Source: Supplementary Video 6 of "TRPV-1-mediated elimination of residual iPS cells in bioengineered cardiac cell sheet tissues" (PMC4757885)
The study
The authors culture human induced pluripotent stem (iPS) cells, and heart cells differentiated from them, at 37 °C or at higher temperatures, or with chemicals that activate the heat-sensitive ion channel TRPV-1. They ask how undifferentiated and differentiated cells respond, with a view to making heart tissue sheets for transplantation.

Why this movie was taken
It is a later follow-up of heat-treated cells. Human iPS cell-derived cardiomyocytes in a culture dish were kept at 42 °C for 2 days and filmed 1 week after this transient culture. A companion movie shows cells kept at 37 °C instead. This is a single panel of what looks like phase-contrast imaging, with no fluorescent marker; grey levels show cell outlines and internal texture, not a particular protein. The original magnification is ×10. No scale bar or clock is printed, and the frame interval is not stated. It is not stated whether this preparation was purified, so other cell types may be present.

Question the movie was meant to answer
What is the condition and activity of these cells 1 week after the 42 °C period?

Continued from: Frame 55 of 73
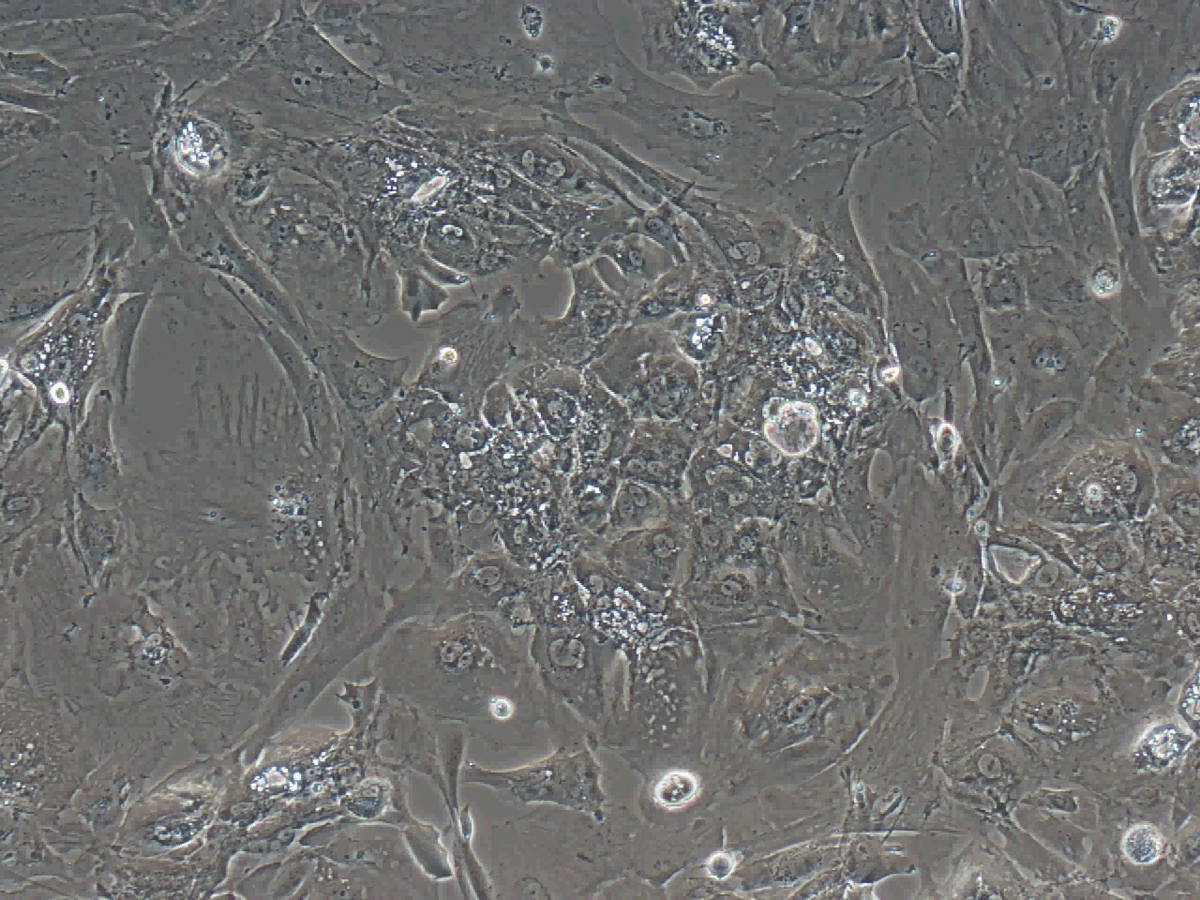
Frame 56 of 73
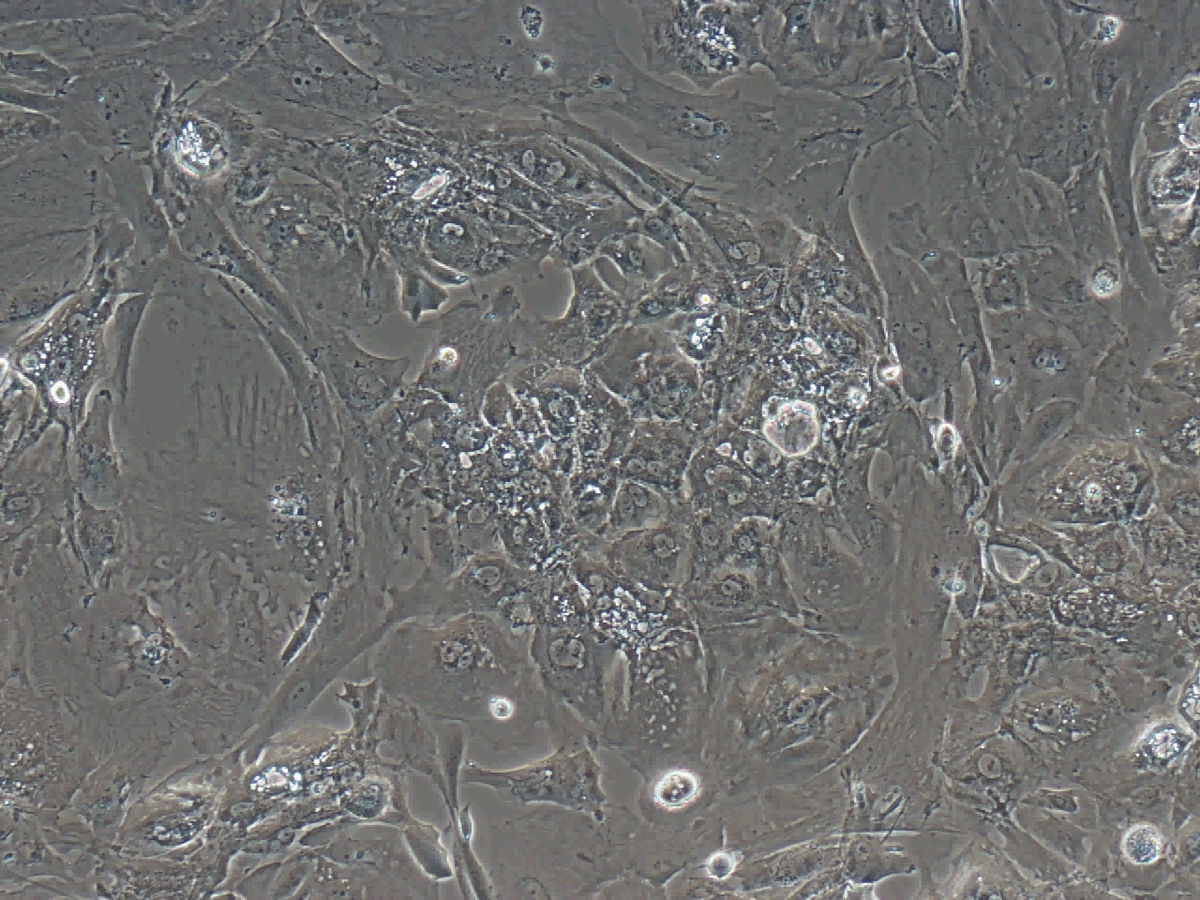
The cells start to let go of their fifth contraction, with myosin probably detaching as calcium falls. The triangular gap, the granular cell below it and most of the central patch have given back roughly half of their pull. The strands beneath the gap begin to separate, the granular cell moves back toward its resting oval, and the lobed rounded cell's notch begins to return.

The large granular cell above the gap instead reaches its greatest shortening in this frame: its far edge is drawn in beside the nucleus and a dark crease opens there. It again trails its neighbours by about one frame. Onsets near frames 5, 18, 30, 42 and 54 are about 12 to 13 frames apart, which is sustained spontaneous beating with little variation in pacing. The broad cell with stress-fibre-like streaks stays still.

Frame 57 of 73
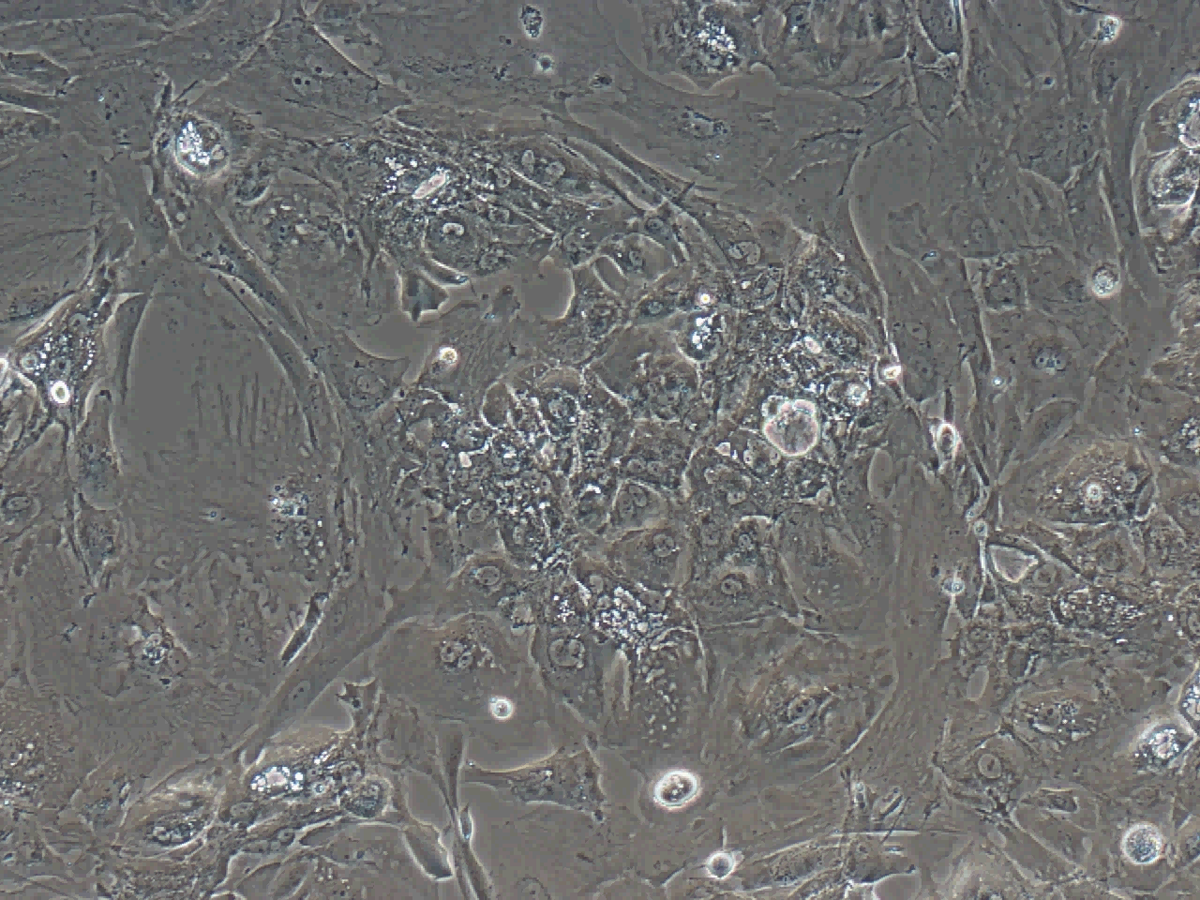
The fifth contraction is almost over, with most of the sheet close to its resting shape, probably because calcium has fallen too low to hold many crossbridges. The triangular gap has narrowed, the strands below it splay, and the round nucleus beside it has faded as it slips back. The central patch has recovered even further, and its lobed rounded cell is clearly notched again, the shape it takes whenever its neighbours stop pulling.

The large granular cell above the gap still keeps about half of its pull, as a curled dark fold beside its nucleus. It is broad and thin at that edge, so the fold may be slack membrane waiting to be stretched flat, or the cell may simply relax more slowly. Its neighbours' full recovery argues against a general relaxation defect. The broad cell with stress-fibre-like streaks stays still.

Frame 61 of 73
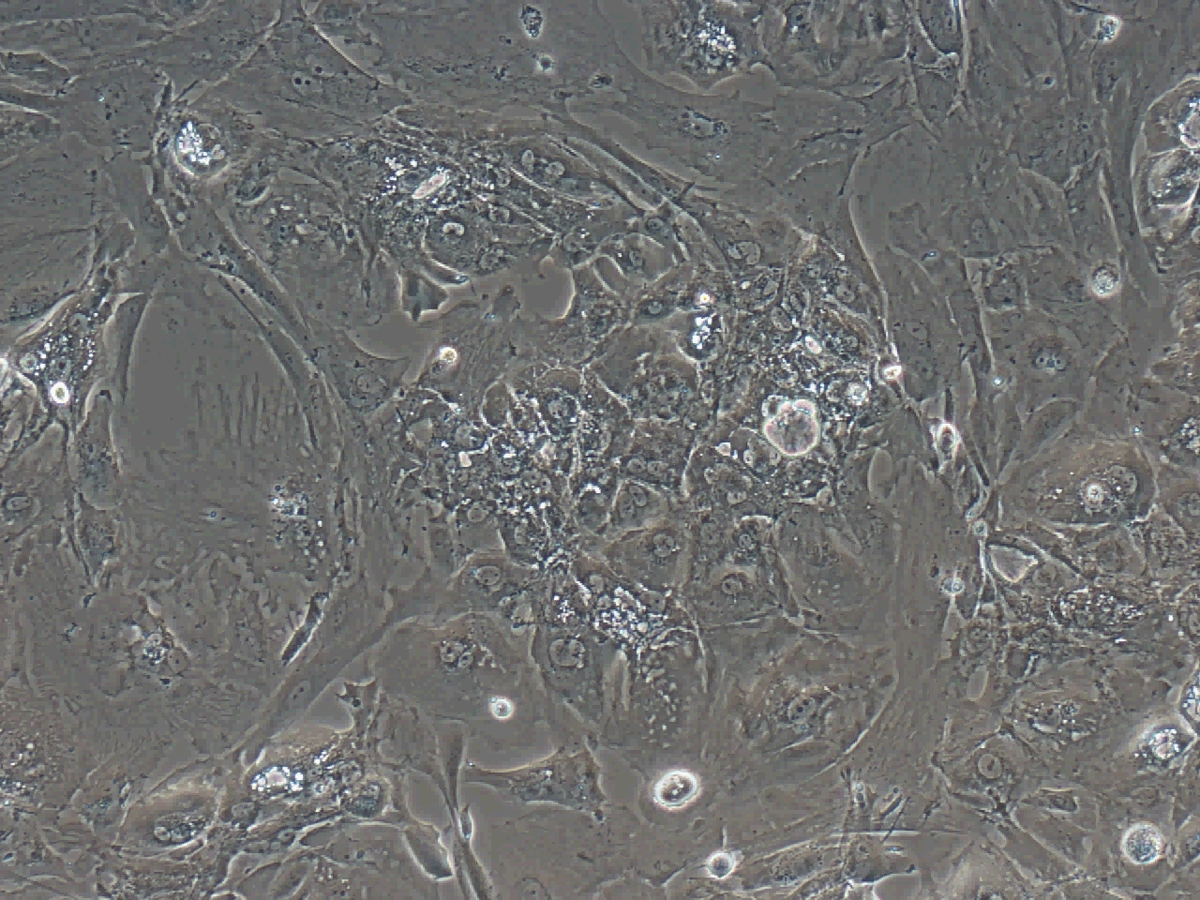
The probable cardiomyocytes complete their fifth relaxation and rest. The large granular cell above the triangular gap opens out its fold by frame 58, and its broad border and oval nucleus then stay unchanged through frame 61. The gap, the granular cell below it, the central patch and the granular cells near the lower-left edge also hold still, so every moving group has returned to its starting position, probably with calcium back in the sarcoplasmic reticulum.

The cells spent only two or three frames pulled in, as in earlier beats, with no sign of incomplete relaxation. The lobed rounded cell keeps its resting notch. Small changes of texture across the sheet at frame 61, including in still cells, come from an image refresh and not from contraction. The broad cell with stress-fibre-like streaks remains still.

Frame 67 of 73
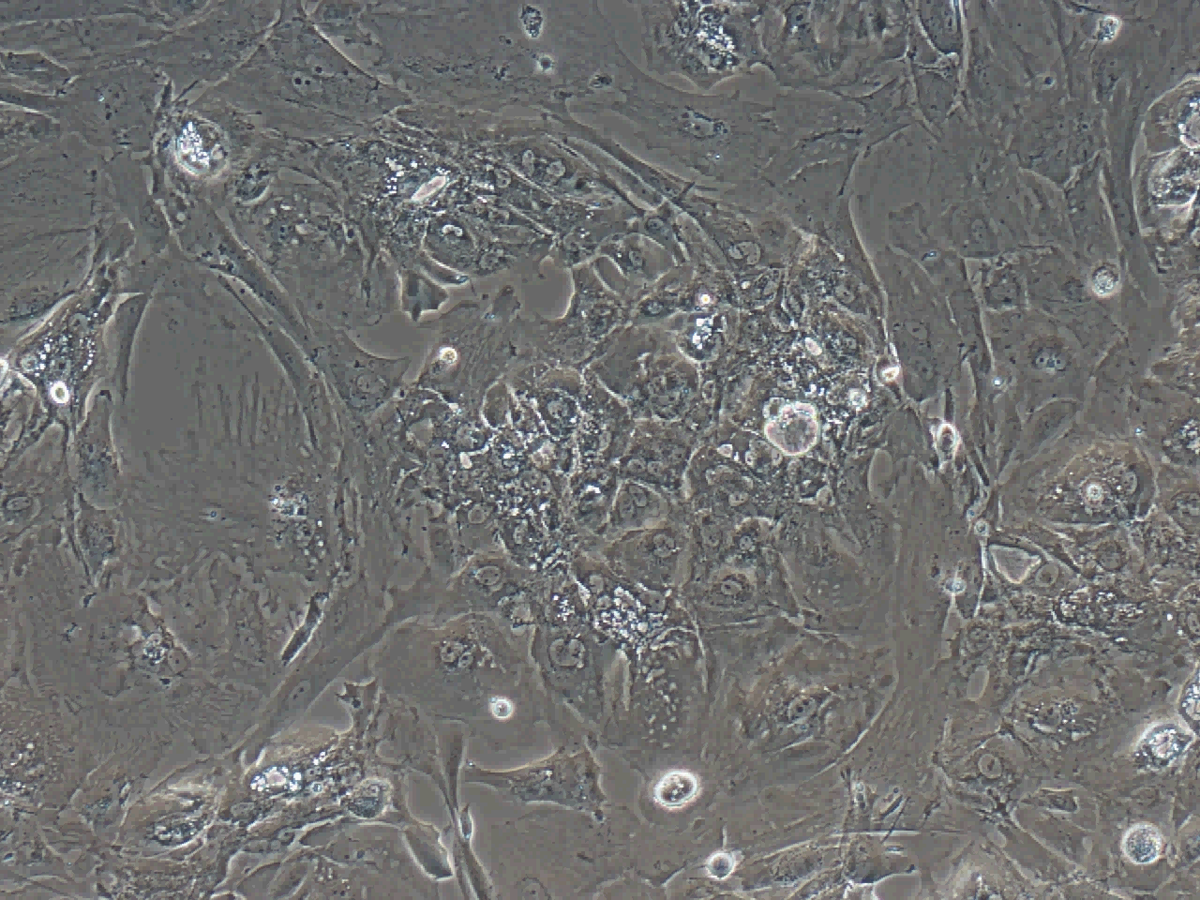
The probable cardiomyocytes rest through frame 65, stir faintly at frame 66, and reach full shortening in a sixth contraction by frame 67, probably as another depolarisation releases calcium onto the sarcomeres. The triangular gap widens, the strands below it draw together, and the round nucleus beside it stands out as it is pulled along. The large granular cell above the gap gathers its granules and starts to draw in its far edge.

The central patch, with its lobed cell pressed rounder on top, and the granular cells near the lower-left edge shift in the same frame, as does the granule-filled rounded cell far to the left. Separated groups move together, which fits electrical coupling, though some may be tugged. The same pattern appeared at frames 19, 31, 43 and 55, each 12 frames apart, so the rhythm is very even and neither speeding up nor slowing. The broad cell with stress-fibre-like streaks stays still.

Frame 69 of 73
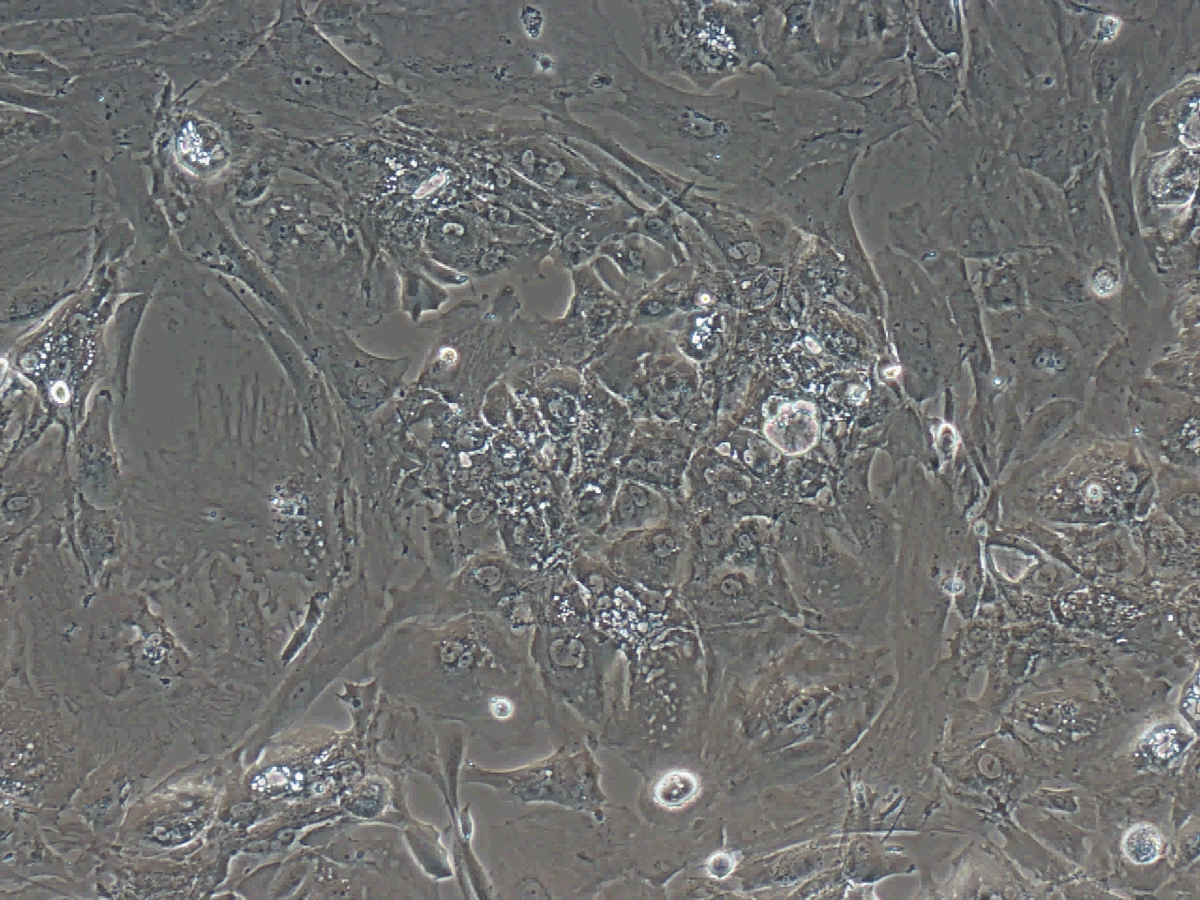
The sixth contraction is largely released, probably as calcium returns to the sarcoplasmic reticulum and myosin lets go. By frame 68 the cells around the triangular gap have given back about a third to a half of their pull, and by frame 69 only about a fifth remains. The gap has narrowed, the strands beneath it splay apart, and the granular cell below is close to its resting oval. In the central patch the lobed rounded cell regains its notch as its neighbours relax.

The large granular cell above the gap trails once more, most drawn in at frame 68 and still creased at frame 69. It has lagged after all six pulls, so the delay is a stable feature. At the speeds measured in other iPS-derived cardiomyocyte sheets, about 10 cm per second (PMC7844414), excitation would need only about a hundredth of a second to cross one millimetre, so slow mechanics explain this lag more easily than slow conduction. The broad cell with stress-fibre-like streaks stays still.

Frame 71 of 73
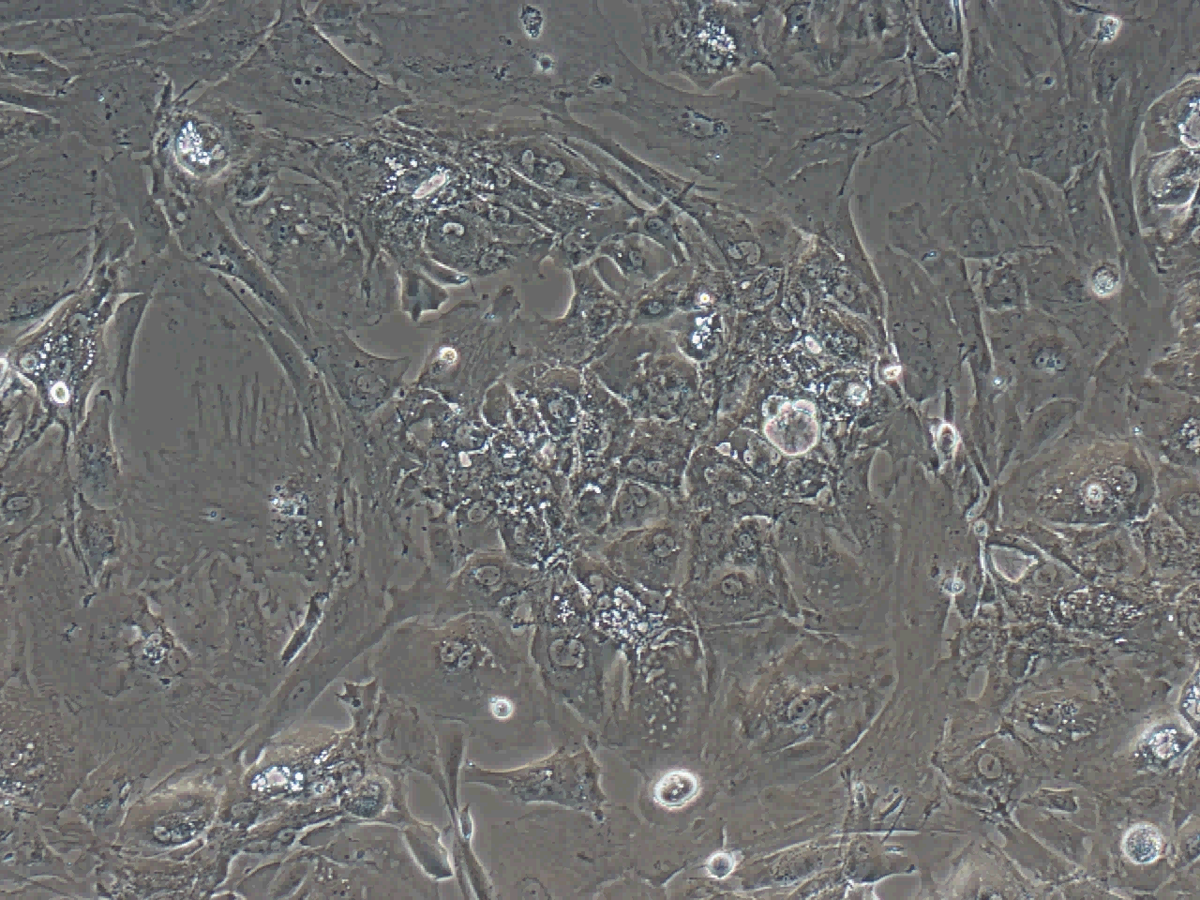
The probable cardiomyocytes have completed their sixth beat and are at rest. The large granular cell above the triangular gap, the last to recover, opens its dark crease by frame 70, and at frame 71 it keeps its broad border and clear oval nucleus. The gap, the granular cell below it, the central patch and the granular cells near the lower-left edge are also back in their resting positions, probably with calcium low and myosin detached.

All six beats have reached a similar extent and ended in full release, so these cells show no sign of fading contraction, contracture or failing relaxation over the recording. The lobed rounded cell is notched again, its usual shape between pulls, so it reports its neighbours' tension passively and in step with them. The broad cell with stress-fibre-like streaks stays still. Beating at rest says little about reserve, and whether heat changed it needs the 37 °C comparison.

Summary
Human iPS-derived cardiomyocytes can beat without a nerve: membrane voltage drifts to threshold, calcium enters and is released from the sarcoplasmic reticulum, sarcomeres shorten, and calcium reuptake lets them relax. Here only the mechanical result is visible.

Probable cardiomyocytes contract six times. Pulls start near frames 5, 18, 30, 42, 54 and 66 and are fullest near frames 6–7, 19, 31, 43, 55 and 67. The cells stay pulled in for only about two or three frames, then rest. Onsets are 11.8 to 12.7 frames apart, mean 12.2, so the rhythm is even, and each beat reaches a similar extent. Cells around the triangular gap, the packed central patch, the granular group above it and the group near the lower-left edge all take part, covering about a fifth of the field. At each pull the gap widens and the strands below it draw together; at release they splay. The broad cell with probable stress fibres stays still, and the culture keeps its layout.

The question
One week after the 42 °C period, these cells are largely attached and spread, and several groups beat spontaneously, regularly and nearly in step, with prompt relaxation and no visible contracture. Peaks at frames 19, 31, 43, 55 and 67, and rest at frames 22, 46, 61 and 71, show this best.

The companion culture kept at 37 °C also beats regularly in several groups, five times in a clip of the same number of frames, about 14.2 frames apart. Recovered contractile activity is therefore of the same kind as in the control. The slightly shorter interval here means little from one field each, and only if both clips share a frame interval.

Activity is answered clearly, condition only partly. Crowded granules and rounded cells suggest some wear, but the 37 °C field also contains granular and rounded cells. The movie cannot give beats per minute, the fraction of cells that survived or their identity.

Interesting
First, the large granular cell above the gap runs about one frame late in every beat, its crease deepest as its neighbours relax (frames 20, 32, 44, 56 and 68). It may contract more slowly, or its thin edge may buckle as tension shifts. Confidence is high for the lag, low for the cause. Faster imaging of calcium with motion tracking in this cell would separate these.

Second, separated groups start within about one frame of each other. Gap junctions could couple them; at about 10 cm per second, as in other iPS-derived cardiomyocyte sheets (PMC7844414), excitation crosses a millimetre far too fast to be timed here if the frame interval is tens of milliseconds. Passive tugging is less likely across still areas but not excluded. Confidence is moderate. Voltage imaging with gap-junction blockers would test this.

Third, the lobed rounded cell in the patch is notched at rest and pressed rounder at each peak, in step with its neighbours, while the broad thin cell never moves. The first is probably a soft, passive cell riding on beating ones, and the second may be a fibroblast. Confidence is moderate for the passive ride, low for identity. A viability dye, then troponin and vimentin staining of the filmed field, would test it.

